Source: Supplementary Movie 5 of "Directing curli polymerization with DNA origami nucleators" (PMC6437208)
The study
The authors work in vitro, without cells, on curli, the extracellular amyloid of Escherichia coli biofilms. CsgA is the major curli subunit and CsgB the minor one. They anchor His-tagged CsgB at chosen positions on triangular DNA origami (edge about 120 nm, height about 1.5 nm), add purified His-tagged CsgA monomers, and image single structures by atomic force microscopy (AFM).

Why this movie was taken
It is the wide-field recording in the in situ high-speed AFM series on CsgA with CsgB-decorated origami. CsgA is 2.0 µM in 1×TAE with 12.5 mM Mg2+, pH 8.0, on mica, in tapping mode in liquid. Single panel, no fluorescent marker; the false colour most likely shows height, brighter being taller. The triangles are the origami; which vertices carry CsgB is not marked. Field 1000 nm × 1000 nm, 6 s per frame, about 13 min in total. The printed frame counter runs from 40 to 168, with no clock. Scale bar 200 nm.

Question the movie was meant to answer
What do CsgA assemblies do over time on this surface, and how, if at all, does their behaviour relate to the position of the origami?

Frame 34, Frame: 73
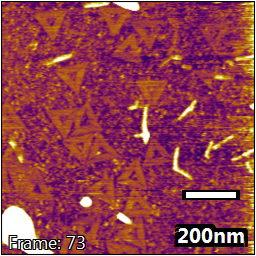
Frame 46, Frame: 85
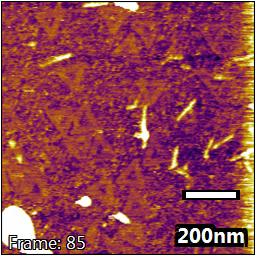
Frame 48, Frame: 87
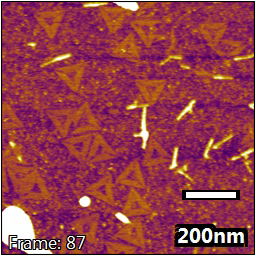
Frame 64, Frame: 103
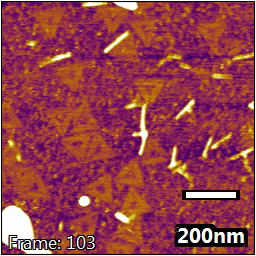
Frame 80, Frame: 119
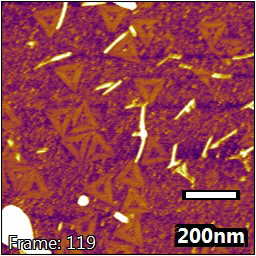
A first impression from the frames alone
Two additional bodies develop on one CsgA rod and turn it into an arrowhead. Seen: a bump from about clock 73 persists, then grows mainly after clock 127 into an arm at a narrow angle. From about clock 142 a second body thickens close to the same end, while the parent changes length by only about 10 nm. Inference: repeated addition at one spot suggests a defect or end-proximal site that favours secondary nucleation or traps oligomers. The long lag before the arm grows suggests a dormant seed. The literature emphasises end growth, so a specific side site would be worth testing.

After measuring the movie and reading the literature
Two side arms sprout on one curli rod
One curli protein rod, filmed by atomic force microscopy, gained two side bodies at different places and times, one of which paused for over five minutes and then grew into an arm, but a single rod cannot show whether the rod made the new arm or merely caught a seed.

The test that would decide the mechanism, nucleation on the rod against capture of a seed, cannot be run on this movie. What follows rests on one rod with two side bodies.

Amyloid fibrils are expected to lengthen at their ends. The first reader saw a CsgA rod turn into an arrowhead and read it as repeated addition at a special site.

The picture is real. After drift correction, a bump steps up beside the rod at file frame 34 (clock 73) and stays. It remains short for about five minutes. From about frame 90 the pixels beyond it turn on in order, giving an arm that reaches about 57 nm from the parent axis at roughly 25 degrees. A second body appears near the tip at frame 71 (clock 110), earlier than reported, and thickens at frame 108. The parent gains about 10 nm after clock 127 and about 18 nm overall. The onset falls in an unstable imaging stretch, but no matching step appears in 22 boxes on four other rods.

The special-site reading gets no support. The bodies attach 37 and 10 nm from the tip. Two random positions would be as close 44% of the time, and both as near one same end 25% of the time; two events cannot exclude a site either. A pause is not peculiar to the arm: the parent's lower end was still for about nine minutes before advancing, and stop-and-go growth is the paper's normal finding.

How the arm began is untested. Ready-made pieces land within one frame in the three cases timed, including a fork where nothing stood before, so a captured seed is sufficient. Against purely passive landing, two bodies on one rod would be rare (P 0.4-1.6%), though the rod was chosen for being striking, and 6 of 27 automated births lay within 20 nm of a fibril against 11% of area (contaminated list). Some affinity for the fibril is therefore plausible, whether it captures or nucleates. The arm also grows faster than the paper's independent mean.

The paper does not describe the arm in the text or figures I read. It infers secondary pathways from bulk kinetics, and its branching speculation was removed in review. Another study finds secondary processes negligible for CsgA. Filmed branching without specific sites is known for huntingtin. The earlier curli HS-AFM paper could not be opened.

Verdict: observation confirmed with a corrected time and position; hot site unsupported; nucleation versus capture undecided. Next, count side-arm starts on many isolated rods with oligomer-free monomer.

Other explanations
1. Fibril-catalysed secondary nucleation from monomer (about 25%). For: the arm starts at the rod; two bodies on one rod exceed passive landing; the source's bulk kinetics claim a dominant secondary pathway. Against: capture gives the same picture, and PMC6325246 finds secondary processes negligible for CsgA. Not separable here.
2. A specific defect or end-proximal hot site (about 5%). Tested on 2 events: two uniform events lie as close together 44% of the time, and both lie at least as near one same end 25% of the time. With n = 2 this cannot exclude a hot site, but gives it no support. Both bodies do lie near the same end and on the same side.
3. Splaying of a hidden lateral filament (about 10%). For: filaments in the rod are unresolved; rod-body signal dips from about 392-402 to 371-393 after A grows. Against: the dip is small, and B appears at previously empty pixels.
4. Probe displacement, double tip or display effect (about 5%). For: A's onset is in the unstable f24-47 stretch. Against: no matching step in 22 boxes on four other rods, and it persists and grows after recovery.

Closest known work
Nearest opened: PMC12203585 (passages), HS-AFM of huntingtin exon 1. Same: secondary fibrils appear on parents, elongate with stagnation phases, and branch, several on one parent, with 'no apparent specific sites'. Differs: protein; there growth runs along the parent before detaching; seen on almost all seeds. What is left as new: one example on CsgA, with a resolved pause before outgrowth, and no proof of nucleation.
PMC11506133 (passages): AFM of Abeta-42; oligomers prefer fibril edges, non-periodic sites, a few hyperactive fibrils. Differs: preformed oligomers were added.
PMC6325246 (passages): CsgA and FapC solution kinetics, secondary processes negligible; the opposing ensemble result.
Sleutel et al. 2017 (PMC5580806), curli HS-AFM: not in the open collection, so the most likely prior report of curli side arms is unchecked.
PMC9900396 and PMC9268375: searched within, no curli-branching passage returned. PMC8729806: listing only.

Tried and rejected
Double-tip copy: 22 boxes on four other rods, no matching step. Isolated-birth map: 6 of 27 detections lay within 20 nm of a fibril, against 11% of free area. This leans towards fibril affinity, but the list includes likely detections from end growth, the frame counter and the scale bar, and omits bodies born touching a rod, such as A and B, so it is not used as proof (the earlier draft said 7 of 27, a miscount). End clustering: not distinguishable from uniform with 2 events. Movies 3 and 4 as replicates: rejected, same recording. Not done: a count of side bodies on every rod, and stall times for all rods.

